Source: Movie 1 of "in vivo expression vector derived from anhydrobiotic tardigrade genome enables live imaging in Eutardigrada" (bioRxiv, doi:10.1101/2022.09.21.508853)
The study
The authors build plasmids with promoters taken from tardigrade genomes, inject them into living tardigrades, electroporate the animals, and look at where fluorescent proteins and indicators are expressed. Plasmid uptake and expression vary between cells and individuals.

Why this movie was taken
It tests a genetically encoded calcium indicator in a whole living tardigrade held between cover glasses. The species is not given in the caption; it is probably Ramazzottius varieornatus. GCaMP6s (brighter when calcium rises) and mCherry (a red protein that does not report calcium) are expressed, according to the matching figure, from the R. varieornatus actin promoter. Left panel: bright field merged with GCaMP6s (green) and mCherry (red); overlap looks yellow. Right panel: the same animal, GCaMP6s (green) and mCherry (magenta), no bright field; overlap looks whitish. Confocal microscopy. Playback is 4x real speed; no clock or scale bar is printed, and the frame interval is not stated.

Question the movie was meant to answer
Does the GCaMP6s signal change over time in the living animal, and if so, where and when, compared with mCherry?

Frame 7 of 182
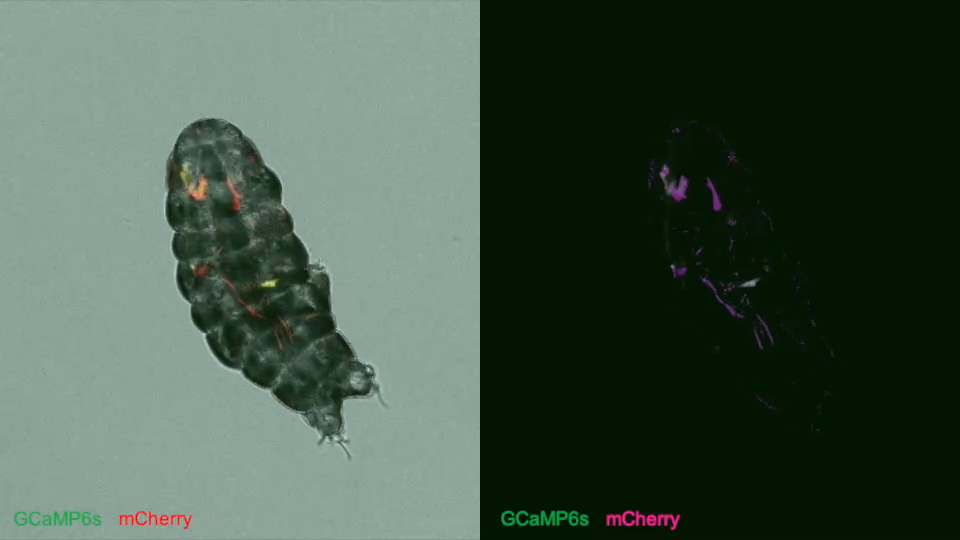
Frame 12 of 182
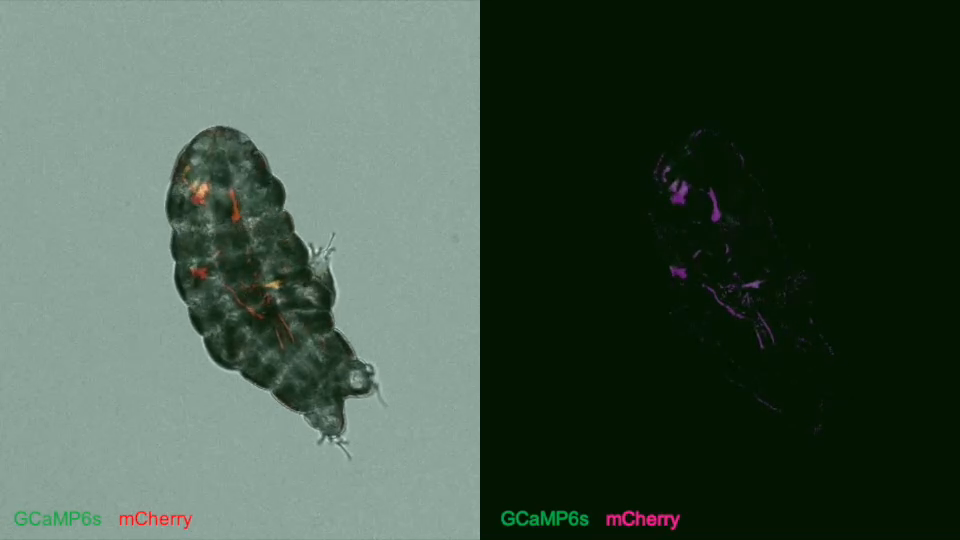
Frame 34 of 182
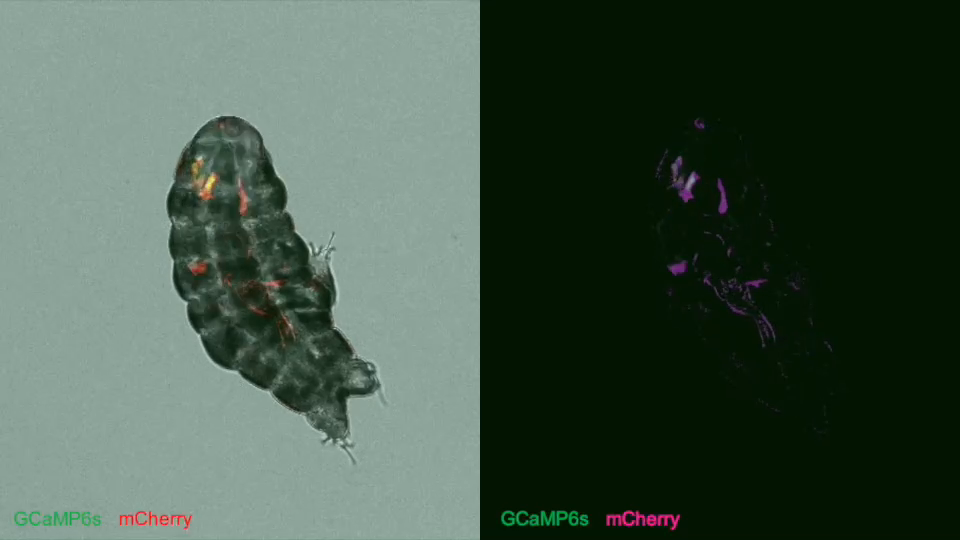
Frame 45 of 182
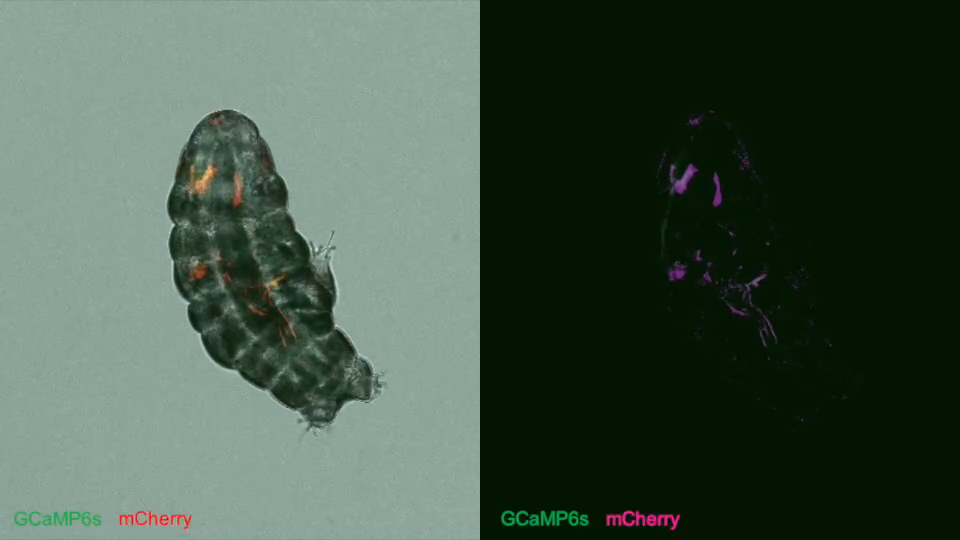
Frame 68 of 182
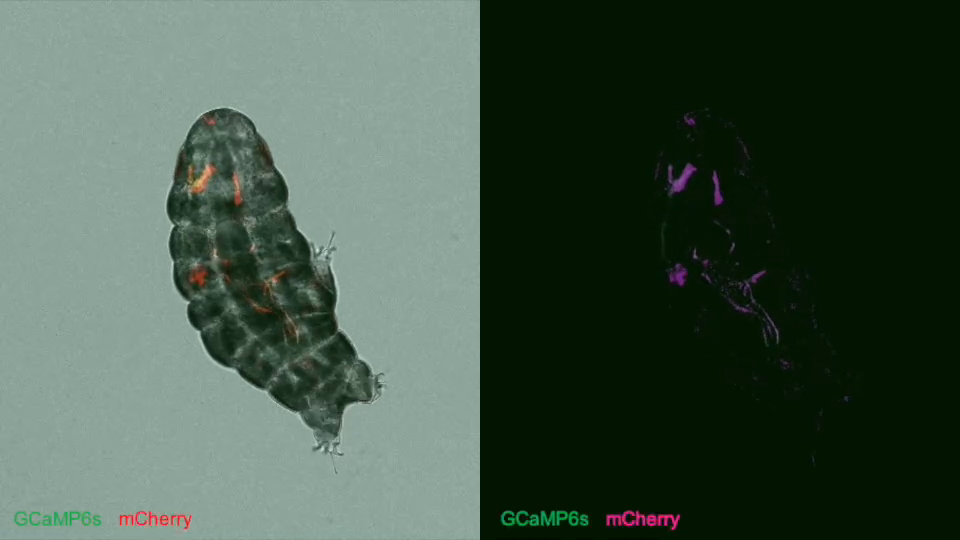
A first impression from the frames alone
Calcium in one cell tracks withdrawal of the adjacent leg, and the leg springs out as the signal starts to fall. Seen: the leg is drawn in to differing degrees during three high-GCaMP6s episodes. It extends around frame 97, when the cell lengthens and GCaMP6s begins to fall, and it stays out while the cell stays low. Inference: the cell is a single leg retractor, and body-fluid pressure extends the leg when the muscle relaxes. The extension is fast although GCaMP6s falls slowly, so the true calcium may drop well before the indicator shows it. The brief extension at frame 6 with a high signal is an exception and suggests that other muscles also act. If confirmed, this gives a single-muscle calcium readout of limb movement in an intact tardigrade.

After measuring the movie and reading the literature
A tardigrade leg muscle's calcium follows leg withdrawal
In one living tardigrade, the leg beside a single glowing cell popped out in all four moments when that cell's calcium signal began to fall, but it also popped out once while the signal stayed high, and the rear legs pulled in at the same four moments, so the cell is probably one part of a whole-body step and not shown to move the leg by itself.

Three decisive tests cannot be run on this movie: showing that the cell attaches to the leg, removing it, and counting more cycles or animals. Cause is therefore untested; what follows is one cell and one leg in one animal.

The claim is that a fluorescent cell at the base of a mid-body leg has high calcium while the leg is drawn in, and that the leg springs out as the signal starts to fall. I measured visible leg area and the cell's GCaMP6s/mCherry ratio.

The association is there. The cell has four high bouts (f1-8, f37-43, f51-60, f70-98). In the last three the leg withdraws by about 10, 15 and 38%, against noise of 5-6 px in about 700. All four falls in signal come with a rapid leg extension, clearest at f96-97 (449 to 711 px). Eight of nine rapid withdrawals lie in, or just before, a high bout. Correlation is -0.81, against -0.38 or weaker for three other cells; p values sit at the floor of about 0.01. After f105 the cell is dim and the leg stays out.

Several results go the other way. One of five rapid extensions (f3-4) happens while the signal is high, and one withdrawal (f131-134) while the cell is silent. Peak ratio does not predict how far the leg withdraws, and the fast withdrawal at f88-92 occurs on a flat plateau. The cell lengthens clearly after only three of four bouts, though its mCherry is denser during all four.

The first reader missed the rear legs. Both pull in at all four falls, just when the mid leg springs out, and they extend at or before three bout onsets. The cell may simply be one member of a body-wide step, and fluid from the rear legs may help inflate the mid leg. That link is not obligatory: at f104-110 the rear legs re-extend with no mid-leg withdrawal. With rear legs and the left cluster held constant, the cell still correlates at -0.77. A sole retractor plus hydraulic release is thus neither shown nor excluded. The idea that true calcium falls before the indicator is consistent with a decay of about 7 frames, but that is inference.

The preprint says only that GCaMP blinks with muscle contraction; Figure 2C does not mark this cell. Anatomy already proposes single-cell leg retractors, and gait work describes third/rear-leg coordination. What remains new is the timing in this one animal: a modest observation of an expected kind. The other movies cannot test it.

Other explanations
1) The cell is active in a body-wide step or posture programme and does not itself move this leg (about 30%). For: rear legs pull in at 4 of 4 falls (f5-8, f38-42, f57-62, f94-98), and both rear legs do so when measured separately (f38-42: same-side 1449 to 1010, other 1229 to 502; f94-98: 1733 to 1457 and 1590 to 1243). Rear area rises at or before three bout onsets (f34, f49, f67). The left cluster switches on near three onsets (f35, f51, f72). Partial correlation rear-mid leg -0.46. Against: rear legs re-extend at f104-110 without mid-leg withdrawal or cell activity; the cell's partial correlation (-0.77) is larger.
2) Fluid from the retracting rear legs inflates the mid leg, with or without muscle relaxation (overlaps with the above; no separate figure). Pressure is untested. f104-110 shows the coupling is not obligatory.
3) Motion or focus artefact in the ratio (about 5%). Against: mCherry normalisation, smooth decay while the leg is still.
4) Coincidence of few events (about 5%): p floor about 0.01, one animal.
5) A position-sensing neuron: not excluded, unlikely given thickening and shortening.

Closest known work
Nearest: PMC6837179 (opened, passages): H. exemplaris leg muscles are single cells; from anatomy M7 is proposed to retract legs I-II, and a strand of iiiM6 to do so in leg III. Same: single-cell leg retractor. Differs: fixed tissue, no activity. What is left as new: the timing of calcium in one leg-base cell against leg position, in one animal and four bouts.
PMC11410187 (opened, passages): third-leg swing suppressed while the ipsilateral rear leg swings and released at its stance. Similar: mid/rear coordination. Differs: free walking, no calcium; which leg pair is seen here is not established.
Source preprint (opened): calcium-contraction link stated in general.
PMC10691217 (opened): TardiVec critique, no match for calcium or muscle.
Searches (titles and abstracts) found no open paper relating calcium to tardigrade leg movement; the index is incomplete.

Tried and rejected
Claw-tip threshold jumped between claws, and claw template matching failed on deformed claws; leg area and edge used instead. The first cell mask drifted onto the neuron after about f107; replaced. By eye the leg looked simply extended in bouts 2-3; measurement showed small withdrawals about ten times noise. Scaling of withdrawal with peak ratio: not found. Left cluster as driver: its falls do not predict extension apart from the shared start. Same-side rear leg alone as the partner: both rear legs move. Movie 2 as replicate: unusable.

